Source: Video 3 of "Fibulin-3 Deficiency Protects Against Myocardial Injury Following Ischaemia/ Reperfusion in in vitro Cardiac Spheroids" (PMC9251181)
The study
The authors build 3D cardiac spheroids from heart cells of 1 to 5-day-old wild-type or fibulin-3 knockout mice (30,000 cells per hanging drop). They expose some to changes in oxygen that mimic ischaemia/reperfusion and compare contraction, cell death and gene expression with controls.

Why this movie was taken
It is the wild-type control (kept in normoxia, 5% O2) in a set of contractility recordings. It is a screen capture of the IonOptix edge-detection software. Top strip: unstained greyscale view of the spheroid, with no fluorescent markers. Below it: red and green traces and vertical lines belonging to the left and right edge detection. Panels at the sides are software settings; "clideo.com" is a watermark. The printed countdown runs from 429.0 to 403.5 s remaining, about 25.5 s; many frames are duplicates. No scale bar. Genotype and treatment are not printed in the frames; they come from the file number and supplement.

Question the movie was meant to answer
Does the spheroid show contractile movement during the recording, and if so, how often, how regularly and how large?

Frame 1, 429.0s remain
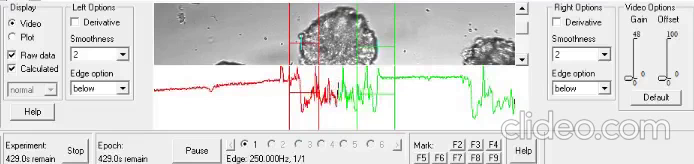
The spheroid is a small piece of rebuilt heart tissue, made when neonatal mouse heart cells settle in a hanging drop and adhere to one another. Such preparations usually mix cardiomyocytes with fibroblasts and endothelial cells, held together by cadherin junctions and the matrix they secrete; this wild-type control should include fibulin-3, a matrix glycoprotein. Neonatal cardiomyocytes can fire spontaneously. Each action potential lets in calcium, which releases more from the sarcoplasmic reticulum and drives the sarcomeres to shorten, and gap junctions spread the excitation so that the coupled cells pull together. If enough of them do, the spheroid's margins move inward and then relax, and edge detection follows that movement on two opposite sides. Normoxia sets the baseline against which ischaemia/reperfusion is judged.

At this moment the cells form a cohesive, dense aggregate with a well-defined, slightly bumpy border and one small rounded cell or bleb on its flank; part of another aggregate lies nearby. The jagged traces are brightness profiles across the tissue, stepping at its borders, so their peaks are not beats. One frame cannot tell whether the spheroid is contracted, relaxed or quiescent, and the intact outline alone does not prove that its cells are viable.

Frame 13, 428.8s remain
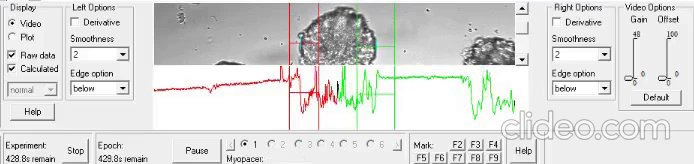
The spheroid is probably relaxing from a contraction already under way when the recording opens. Over 0.2 s the margin opposite the small rounded cell or bleb moves back toward the centre by about 1.4% of the spheroid's width. The bleb-bearing flank moves too, by about half a percent, mostly toward the crown and slightly outward, so the tissue is changing shape or shifting as a unit rather than narrowing from both sides. The neighbouring aggregate moves far less, which argues for movement generated in this tissue rather than stage drift.

The speed suits the end of a calcium transient, when cross-bridges detach and stretched matrix and neighbouring cells recoil, and is too fast for cell migration or compaction. An inward step of one margin could also be the start of shortening, and one movement cannot settle the phase.

The status line now names the MyoPacer, a field stimulator, but shows no readable setting, so any beating could be paced rather than spontaneous.

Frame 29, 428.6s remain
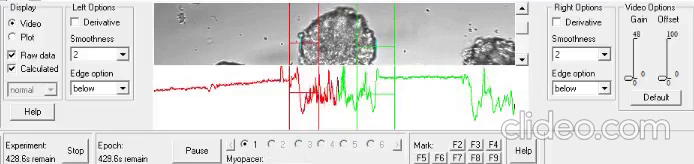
The spheroid finishes returning to rest over this 0.2 s. The margin opposite the bleb is already nearly still, while the bleb-side flank completes its smaller return toward the crown and outward, by roughly half a percent of the spheroid's width. A fast movement that slows into a settled position is what relaxing cardiomyocytes should produce: calcium is pumped back into the sarcoplasmic reticulum, force falls, and the elastic tissue recoils more and more slowly. This supports reading the opening movement as relaxation.

Inside the tissue, the brightness profile changes with it, most clearly in the bleb-side half, where a tall peak near that margin falls and others appear deeper in. Coarse tissue sliding across the measured line would do this. The neighbouring aggregate's profile also changes a little, so a small shared shift or focus change adds to the pattern, but it is smaller than the flank's own movement. No full beat has yet been seen from start to finish.

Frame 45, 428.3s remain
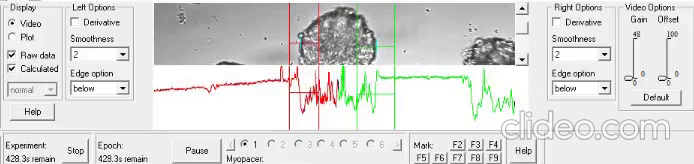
The spheroid is mechanically quiet over this 0.3 s, probably in the diastolic interval after the relaxation just seen. Both margins hold within a few tenths of a percent of the spheroid's width. In resting cardiomyocytes cytosolic calcium is low, most cross-bridges are detached and the shape is set by passive stiffness of cells and matrix, so a steady outline is expected.

Within the tissue, brightness peaks rise and fall a little without a matching sideways movement of the border. The small vertical shift that remains is partly shared by the neighbouring aggregate, so slight vibration or focus change explains it better than local tugging.

The cells could still be excitable: spontaneous beats in neonatal heart cultures can be a second or more apart, and a stimulator would impose its own interval. Whether this pause ends in another contraction will show whether the opening movement belonged to a beat.

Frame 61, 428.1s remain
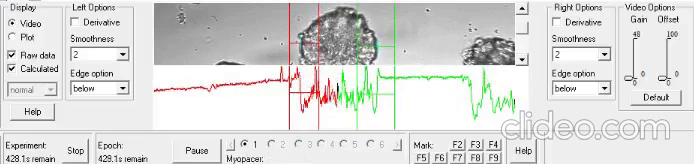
The spheroid contracts again, and this time the onset is seen. At about 428.2 s the tissue begins to shift, and within about 0.1 s the margin opposite the bleb is pushed outward by roughly 1.7% of the spheroid's width. The bleb-bearing flank moves inward by about 1% and also away from the crown. The neighbouring aggregate stays in place, so this is the spheroid's own movement.

The abrupt onset suits cardiomyocytes firing together and shortening on a calcium transient. Both flanks travel the same way, so the spheroid is pulled over and bulges on one side instead of narrowing. Probably the shortening cells lie mainly on the bleb flank or below the visible strip, and the tissue opposite, nearly incompressible, is pushed out. The simultaneous rise of the tall bleb-side brightness peak is the same movement crossing the measured line.

This displaced shape matches the opening of the recording, about 1 s earlier, so two contractions are now likely. Rate and pacing cannot yet be judged.

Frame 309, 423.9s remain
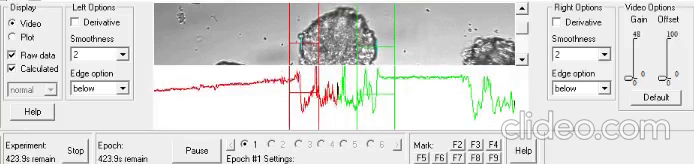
The spheroid is beating rhythmically. The contraction under way at 428.1 s relaxes within about 0.3 s, and four more follow, at about 427.1, 425.9, 425.0 and 424.0 s; at 423.9 s the tissue is still in the last of them. Intervals are 0.95 to 1.2 s, about 1.0 s on average, and infrequent screen refreshes account for at least part of the spread.

Each beat repeats the same deformation: the margin opposite the bleb is pushed outward by just over 1% of the width, the bleb flank moves inward and away from the crown, and the tall bleb-side brightness peak rises as a central one falls. The onset is abrupt and the return slower, the order expected when calcium release is synchronous and its removal gradual. The same cells therefore probably start or dominate each beat, with gap junctions carrying excitation onward.

The neighbouring aggregate does not move in step, which argues against vibration. Spontaneous firing and field pacing would both suit this rate. Resting shape and width are unchanged.

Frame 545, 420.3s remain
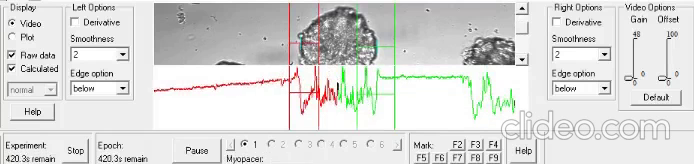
The spheroid keeps beating about once a second. It relaxes just after 423.9 s, contracts again near 423.1, 422.0 and 421.1 s, and has begun a fourth contraction where the printed clock reads 420.3 s. The change between 420.8 and 420.7 s, when the tall bleb-side peak drops and the tissue inside the opposite margin moves inward, is relaxation, as elastic recoil and calcium removal return the tissue to rest. The reversal by 420.3 s is the next contraction.

The outward push of the margin opposite the bleb stays close to 1.1 to 1.4% of the spheroid's width, so neither force nor coupling appears to be failing. The contracted shape lingers for about 0.6 s near 423 s, but the picture is frozen then, so a prolonged beat cannot be inferred.

Between beats the spheroid returns to the same shape and width, so there is no net compaction. Intervals of 0.9 to 1.05 s look regular within the refresh limits. Pacing remains unresolved.

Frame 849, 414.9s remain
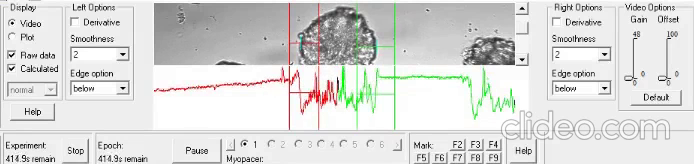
The spheroid goes on beating with little change in strength. Five further contractions show in this interval, although the screen now refreshes rarely. One is caught only when partly relaxed and looks small; the other four push the margin opposite the bleb outward by about 1.0 to 1.4% of the width. At 414.9 s the tissue is partway back to rest from the latest one. Near 417.5 s the fall of the tall bleb-side peak is again relaxation rather than the beat itself.

The neighbouring aggregate shows no movement timed to these beats, which favours cardiomyocytes pulling on this tissue over vibration. It may be quiescent, mostly non-contractile, or moving where the strip cannot show it.

The printed clock stalls at 417.5 s for more than 2 s while the image still changes, and some contracted images stay frozen for about half a second. The apparent spacing of 0.7 to 1.15 s therefore probably reflects late refreshes, and the average remains close to one beat per second. No rundown or lasting shortening is evident.

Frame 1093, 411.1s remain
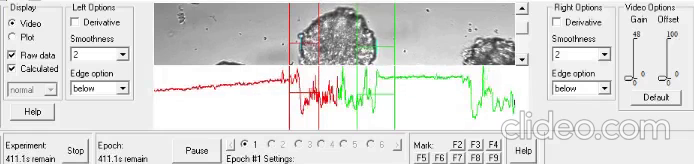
The spheroid apparently drops one beat, then resumes. After relaxing by 414.6 s it stays at rest through the time near 414.0 s when the next contraction was due. The image is refreshed at 413.9 s and several times afterwards and still shows resting tissue. The next contraction comes at about 413.1 s, roughly 2 s after the last, and others follow near 412.0 and 411.1 s; at 411.1 s the tissue is already relaxing.

Resuming after about two normal intervals suggests that the rhythm source kept time while one excitation failed to spread or to trigger contraction. A stimulus that failed to capture, or a pacemaker region whose impulse was blocked on leaving it, would do this. A very brief beat hidden between refreshes is less likely.

The contractions on either side push the margin opposite the bleb outward as far as before. The brightness profile lags the picture near 412.0 s, showing the resting pattern while the tissue is contracted. Just after the last upstroke both aggregates shift slightly together, a shared disturbance separate from the beat.

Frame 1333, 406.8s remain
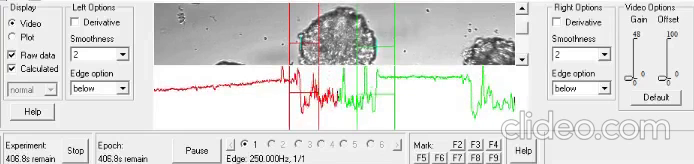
The spheroid beats steadily again, with no sign that the pause weakened it. Four contractions occur, near 410.1, 409.0, 407.9 and 407.1 s, at intervals of 0.85 to 1.1 s. At 406.8 s the tissue is relaxing from the last of them. The stretch of nearly constant texture from 407.7 to 407.2 s is the diastolic interval before it.

In each beat the tall bleb-side brightness peak rises as the margin opposite the bleb is pushed outward by 1.2 to 1.4% of the width, then both return. That movement is outward because the tissue is shoved toward that side while the bleb flank is drawn inward and away from the crown. Edge-to-edge length therefore hardly changes, and an edge detector would report the beat better from one margin than from the difference between the two.

The constant amplitude suggests that calcium release and cell coupling recover fully between beats. The 250 Hz now shown is probably the edge detector's sampling rate, not a beat or pacing rate. The source of the rhythm is still not shown.

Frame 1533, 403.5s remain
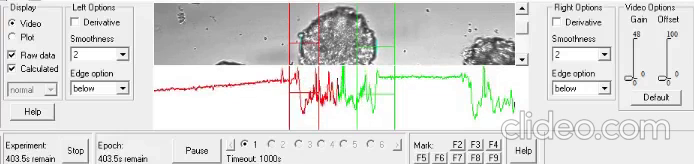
The spheroid is still beating when the recording ends. It contracts near 406.0, 405.0 and 403.9 s and is back at rest by 403.5 s. In the last cycle the tall bleb-side peak grows as the margin opposite the bleb is pushed outward, mostly reverses by 403.7 s, and the resting pattern of 404.5 s returns. Onset within about 0.1 s and return over 0.3 to 0.4 s suit a synchronous calcium transient followed by slower calcium removal and recoil.

Intervals of 1.05 to 1.1 s agree with the earlier ones, so the rate is about 60 beats per minute. The beats stay close to a fixed one-second spacing, including across the single pause. Such clock-like timing would suit a 1 Hz stimulus, but a steady spontaneous pacemaker is not excluded.

The outward push is still about 1.2 to 1.4% of the width, as at the start, and resting shape is unchanged. Contraction has therefore neither run down nor left the tissue shortened over these 25 s.

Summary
Neonatal mouse heart cells in a hanging drop adhere into a small tissue in which cardiomyocytes, typically mixed with fibroblasts and endothelial cells, can fire, release calcium and shorten together through gap junctions and shared matrix. Here the spheroid beats throughout the 25.5 s. It relaxes from one contraction as the recording opens, and 24 more follow, about 1.0 s apart. Each begins within about 0.1 s and subsides over about 0.3 to 0.4 s. The bleb-bearing flank is drawn inward and away from the crown, while the margin opposite is pushed outward, so the tissue is shoved to one side rather than narrowed. One beat due near 414.0 s does not appear, and the rhythm then resumes after about two normal intervals. Resting shape and stroke size are the same at the end as at the start. The neighbouring aggregate does not move with the beats, so vibration or focus drift cannot explain them.

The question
Yes, the spheroid shows contractile movement. It is frequent (about 60 beats per minute) and regular: apart from the one missing beat, onsets fit a one-second spacing to about 0.1 s, and stalled or duplicated frames account for at least part of that scatter. It is small: the more mobile margin moves by about 1.3% of the spheroid's width, while edge-to-edge width rises by only about half a percent, so fractional shortening would understate the beat. The same measurement finds no regular beat in the companion wild-type recording after ischaemia/reperfusion, and about 1.7 beats per second in the companion knockout control. One spheroid per condition cannot establish a group difference. No stimulator setting is visible, so spontaneous and paced activity cannot be separated.

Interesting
First, the rhythm is clock-like. Faster spontaneous rates, about 180 per minute in two-dimensional neonatal mouse cultures and 288 in patches of mouse cardiac spheroids, are quoted in other work [PMC7968457]. A 1 Hz stimulus, a cool chamber or a slow pacemaker region could explain the difference. The differing rates of the companion recordings favour spontaneous firing if all were made with the same settings. Confidence is low. Recording with the stimulator off, at measured temperature, would decide.

Second, the missing beat probably reflects failed capture of a stimulus or block of an impulse leaving its pacemaker, since timing resumes as if the source had continued. Confidence is low to moderate, because the screen refreshes unevenly. Calcium or voltage imaging at high speed would show whether excitation began and failed to spread.

Third, one flank is drawn inward while the other bulges outward. The contracting cells may be concentrated on the bleb side or below the visible strip, or the tissue may be anchored unevenly. Confidence is low to moderate. Motion maps of the whole spheroid, followed by troponin and vimentin staining, would test this; a myosin inhibitor such as blebbistatin should abolish the movement.

Fourth, the neighbouring aggregate shows no beat in step. It may be quiescent, poor in cardiomyocytes or dying. Confidence is low. Calcium imaging of both, with viability dyes, would separate these.

